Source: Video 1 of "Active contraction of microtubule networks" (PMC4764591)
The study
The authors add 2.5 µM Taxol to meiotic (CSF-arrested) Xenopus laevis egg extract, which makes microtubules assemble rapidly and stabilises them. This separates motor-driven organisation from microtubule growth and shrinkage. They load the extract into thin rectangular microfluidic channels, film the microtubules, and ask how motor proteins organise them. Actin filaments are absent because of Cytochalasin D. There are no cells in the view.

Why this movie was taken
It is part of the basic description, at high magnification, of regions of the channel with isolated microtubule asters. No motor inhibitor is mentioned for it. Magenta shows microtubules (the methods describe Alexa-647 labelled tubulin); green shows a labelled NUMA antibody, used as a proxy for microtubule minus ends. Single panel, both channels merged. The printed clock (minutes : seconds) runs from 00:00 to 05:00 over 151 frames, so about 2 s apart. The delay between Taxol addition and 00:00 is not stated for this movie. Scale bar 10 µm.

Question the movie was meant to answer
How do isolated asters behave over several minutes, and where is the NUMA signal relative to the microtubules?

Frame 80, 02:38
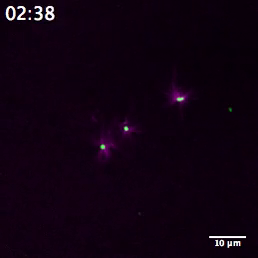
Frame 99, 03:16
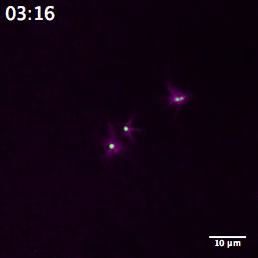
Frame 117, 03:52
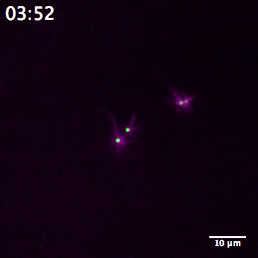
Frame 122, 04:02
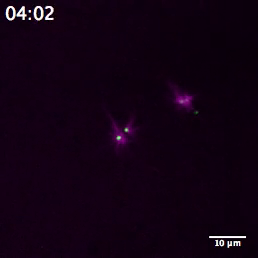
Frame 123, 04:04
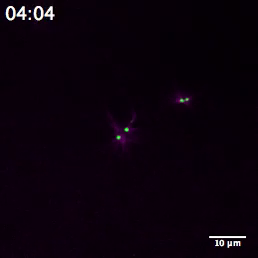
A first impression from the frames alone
One partner is almost pinned while the other travels, and the sparser aster can be the pinned one. Seen: in the first merger the outer aster does nearly all the moving. In the second, the newcomer stays within about 1 µm of one place from 02:38 to the end while the left aster covers about 6 µm. Established: mutual pulling gives equal and opposite forces, so at low Reynolds number the body with less drag should move more. The newcomer shows fewer arms, so the drag expectation is reversed, and it moved freely before 02:30. Inference: the newcomer gained an unseen anchor (out-of-focus microtubules, wall contact, surrounding network) or flow balances its pull.

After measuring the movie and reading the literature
One aster stays put while its partner travels
In both mergers seen in one movie of microtubule asters in frog egg extract, nearly all of the approach was made by one aster, and in one of the two the aster that stayed still was the smaller-looking one; what held it still was not tested.

Two asters pulling on each other in still fluid should both move, the one with less drag moving more. I tracked the NUMA-marked cores to test the report that this fails.

What cannot be tested comes first: this movie has no z-stack, tracer beads, laser cut or motor block, and my flow map failed because the haze was too poor, although the same method followed an aster. The cause of the stillness is therefore untested.

The motion itself is real. In 2 of 2 mergers one aster did nearly all the closing: 7.41 against 0.18 um in the first, 6.63 against 0.23 um in the second. A second tracker agrees (6.73 and 0.33 um). The newcomer had moved several micrometres before it stopped. In 1 of 2 mergers the still partner was the smaller-looking one: its visible tubulin was 0.50-0.79 of the left aster's up to frame 121, but about equal once they overlapped. In frames 92-122, mostly within the clear-contrast period, the split was 4.3 to 0.15 um. In the other merger the smaller aster moved, as drag predicts, although a twofold size difference cannot give a 40:1 split. Against a general rule, a third approach without merger, newcomer and merged pair in frames 46-61, was shared equally.

The anchor is only partly supported. The left aster moved at up to 15.8 um/min before any partner was in focus, and in frames 71-92 it travelled more than 60 degrees off the line to the newcomer. Its travel is therefore not all due to pulling by the newcomer. From frame 92 it headed straight at the newcomer, which still hardly moved. Uniform flow would need 3.2 um of drift for equal drags; the merged pair moved 1.1 um that way, mostly late. Local flow remains open. No tether, bridge or unusually low jitter was found. The newcomer came into focus within about three frames, so much of it may lie out of plane.

I put an external load from out-of-plane microtubules, network or wall at about 45%, local flow or self-transport at 33%, tug-of-war at 15%.

Figure 1C shows the first merger without measuring it; Figures 2, 4 and 6 concern the bulk network. The text reports coalescence and considers wall drag only for the bulk. The nearest mechanism I opened is a model in which coalescing asters also feel immobilised motors. What is new is a measured one-sided split in two mergers, with one case against size order. That is modest, and ordinary mechanics can explain it.

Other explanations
1. Local flow or self-transport of A, with D's pull cancelled by drift (about 33%).
FOR: A moved at up to 15.8 um/min in frames 9-25 with no partner in focus, and in frames 71-92 it travelled 61-68 degrees off the line to D. A and D kept about 8.5 um apart in frames 46-71 while both moved. Video 2 shows drift up to 24 um/min.
AGAINST: equal drags need 3.2 um of drift towards D in frames 80-146, and the visible size ratio 4.1 um; the merged pair 17 um away moved 1.1 um that way, mostly late. This disfavours uniform flow, not local flow. A turned onto D (within 9 degrees) only from frame 92.
2. Tug-of-war between neighbours on both sides (about 15%).
FOR: D lies between A and the merged pair; B-C moved towards D after C arrived.
AGAINST: 17 um gap without a visible bridge, and D stayed when the pair receded.
3. Free mutual pull with D's drag hidden by 2D imaging (about 6%). Needs roughly 9-fold or more drag difference between asters with similar NUMA cores.
4. Tracking, compression or stage artefact (under 1%): two trackers agree.

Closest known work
Nearest overall: the source, PMC4764591 (opened): same movie, reports coalescence, reciprocal forces and possible wall drag for the bulk. What is left as new is only the measured one-sided split in two mergers, and the one case where the smaller-looking partner is the still one.
Nearest in mechanism: PMC5051731 (opened, passages): modelled mouse-oocyte asters coalesce through minus-end-directed complexes and also feel immobilised motors and a tug-of-war. Same idea of outside anchoring; differs in being simulation with dynamic microtubules and no pinned partner measured.
PMC4764552 (opened, passages; Insight on the source): nothing on pairs in passages returned.
PMC9835929 (opened, passages): kinesin-4 asters merge; no partner asymmetry in passages read.
PMC10911390 (opened, passages): Drosophila aster pairs with boundary forces; repulsive.
PMC10627822 (opened, passages): C. elegans asters pulled apart by external dynein-dependent forces.
PMC10881172 (opened, word search): no aster merging found.
PMC5838244 (abstract only): aster drag in C. elegans.
Nine searches found no report of the smaller partner staying still during merging; they cover open titles and abstracts only, weak evidence of absence.

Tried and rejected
Flow map from the magenta haze: the aster control tile correlated 0.89-0.97, haze tiles mostly 0.25-0.78 with scattered shifts, so local flow is unmeasured, not absent. Green specks as tracers: visible for one to a few frames apart from the stuck one. D to merged-pair bridge: none. NUMA streak on D's far arm as a tether: it fades and by frame 146 the nearest peak is close to the core; proves nothing. Jitter as an anchoring test: not discriminating. D's arm direction: far-side arms exist but do not dominate. D response to A's pull: weak and few windows. First track merged B and C after contact; replaced by two-spot fits. Size contrast through the whole merger: rejected after frame 122.

